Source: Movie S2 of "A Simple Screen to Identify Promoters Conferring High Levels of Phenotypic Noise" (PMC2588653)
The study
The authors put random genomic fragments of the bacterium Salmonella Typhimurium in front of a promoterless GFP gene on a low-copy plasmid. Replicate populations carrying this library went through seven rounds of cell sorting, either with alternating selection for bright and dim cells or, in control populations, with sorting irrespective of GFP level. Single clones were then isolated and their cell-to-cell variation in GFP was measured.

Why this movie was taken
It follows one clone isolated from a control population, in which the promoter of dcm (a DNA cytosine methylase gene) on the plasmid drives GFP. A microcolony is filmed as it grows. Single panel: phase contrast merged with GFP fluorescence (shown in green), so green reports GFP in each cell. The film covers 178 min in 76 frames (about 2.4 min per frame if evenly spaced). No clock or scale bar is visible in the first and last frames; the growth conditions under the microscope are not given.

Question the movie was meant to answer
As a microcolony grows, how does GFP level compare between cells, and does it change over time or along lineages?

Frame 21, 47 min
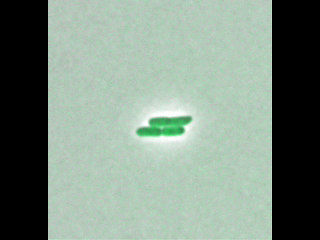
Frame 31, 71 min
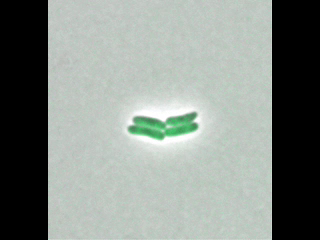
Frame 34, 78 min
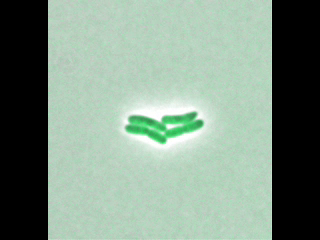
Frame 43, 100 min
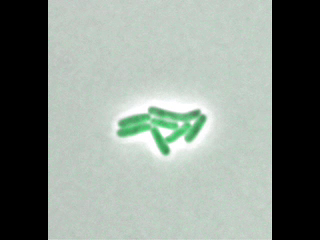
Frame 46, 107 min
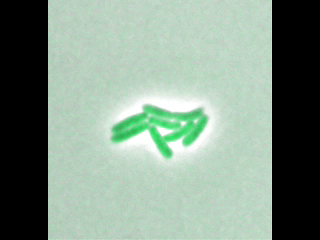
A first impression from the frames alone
The cell inheriting one founder pole divides later than its sister in four successive rounds. Seen in frames: the upper first daughter is split at about 57-59 min, roughly 10 min after its sister. Its right daughter splits by 109 min, versus 83-88 for the left. The next pole-bearing cell splits by 138, versus 131, and the next by 166-169, versus about 150 for its sister (the rightmost upright cell). The notes treat these as separate late cells, but following the outer pole joins them into one lineage. Elongation looks normal, so septation is what lags. Inference: something held at this pole, such as damaged or aggregated protein, an odd wall, or adhesion or tilt, may delay division. Old-pole ageing is known in E. coli, but age alone fits poorly because the founder's opposite old pole, in the lower left lineage, is not consistently late. Four ordered comparisons picked after the fact in one colony could be chance.

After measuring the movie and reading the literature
One pole's heirs divide late four times running
In one Salmonella microcolony, the cell that kept one end of the founder divided later than its sister in 4 of 4 rounds, but the most delayed cell of all lacked that founder end, a second movie did not repeat the run, and one colony cannot rule out chance.

What is missing comes first. The claim needs replicate dcm colonies, and an aggregate or FtsZ marker for its mechanism; neither exists here. The one other movie came out against it: in Movie S1, 0 of 2 founder poles is late every round, though one is late in 3 of 4.

The ordering itself is real. I followed the cell carrying the founder's upper-right end by eye through the film. It split after its sister in 4 of 4 rounds: frames 23 vs 20, 46-47 vs 37, 57-58 vs 54-55 and 71 vs 64. The authors' lineage tree, Fig S3, plots the same gaps as 8, 18, 6 and 14 minutes. The reader named the wrong sister in round 4, but the true one also divided first.

The lag in septation is narrower than claimed. In round 1 the late cell was simply shorter, and both sisters divided at about 45 px. In rounds 2 to 4 the late cell divided longer, about 60 vs 44, 57 vs 47 and 59 vs 41 px. Elongation was similar in rounds 2 and 3, but in round 4 the sister grew faster, 0.075-0.092 vs 0.058 per frame.

A factor at this founder pole is not supported. The cell most delayed against its sister, S2L, lacks that pole: it split at frame 60 against 48-49, after reaching at least 65 px at a normal rate. The opposite founder pole shows no trend. Of 18 cells measured before division, 4 were overlong: 4 of 9 in the upper founder daughter's clade and 0 of 9 in the lower (two-sided p = 0.08, post hoc).

General old-pole delay does no better than suggestive: 4 of 5 clear pairs here, 6 of 8 with Movie S1 (p = 0.14), with counterexamples in both movies and many ties. Chance suffices: a tree without ties has one always-later path, which falls on a founder pole with probability 0.125. Against that, the gaps are large for this tree, and their clustering could reflect an inherited state; that is inference.

Old-pole cells growing or dividing more slowly is established in E. coli. I found no Salmonella pole-age study. The paper plots these times; the text I read neither marks poles nor discusses them. Many pole-tracked colonies, scored for length at division against pole age, would settle it.

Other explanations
1. General old-pole delay (about 25%). For: the older-pole daughter was later in 4 of 5 clear pairs here (gap 3 frames or more: S2L, P2, P3, P4; p = 0.19). Against: the rightmost upright cell has the older pole but split 3 frames before its sister (60 vs 63); most other pairs tie; Movie S1 gives about 2 of 3; pooled 6 of 8, p = 0.14.
2. A factor held at this founder pole: aggregate, odd wall, adhesion or tilt (about 8%). For: 4 of 4; tip tapered and often blurred; at frame 19, 3 px from the tip, width 7.0 px vs 8.5 for the other pole. Against: at frame 16 the widths were alike (8.0 vs 8.25); S2L; no aggregate seen. No aggregate or FtsZ marker exists, so the cause cannot be tested here.
3. Colony-edge bending or mechanics (about 5%). For: late cells lie on the rim, several curved. Against: S3 and S4 also lie on the rim and divided sooner; lower rim cells are near-synchronous. Not measured.
4. Tracking, focus or timing artefact (about 2%). Against: both sisters are seen in the same frames and the authors' tree agrees.

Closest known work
Nearest: PMC546039 (Stewart 2005, opened in part). E. coli microcolonies, poles tracked, old-pole cells grow more slowly; it cites one earlier experiment hinting that old-pole cells divide later than siblings. Differs: 94 films and an effect on growth rate; here one Salmonella colony, with late division at greater length.
PMC4694651 (opened in part): E. coli at pH 6, old-pole division time 45.8 vs 38.1 min; none at pH 7.5. Same readout, replicated colonies.
PMC6792439 (opened in part): the maternal old-pole lineage has longer doubling times without visible aggregates. Same lineage view; mother machine, E. coli.
PMC4836754 (opened in part): csrA mutants with glycogen at old poles stop dividing and then elongate very little. A pole-held cause; differs because cells here keep elongating.
PMC3018420 (not opened; search hit in a check, summarised): no division asymmetry associated with old poles.
What would be left as new: only the species and the longer length at division, in one colony. Salmonella searches found no pole-age study.

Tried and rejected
Tip-width profiling: usable only while the pole was isolated (frames 16-19); later values merge with neighbours and were discarded. Midline tracing: traces whose ends failed to extend were dropped from rates; some final lengths (S2R, Movie S1 Bbb) are lower limits. Added on review: more points for S2L, S2R, S4 and S2, which raised S4's rate and weakened "normal elongation" for round 4; old-pole counts pooled over both movies were not significant. Not possible here: replicate dcm colonies, aggregate marker, FtsZ marker.

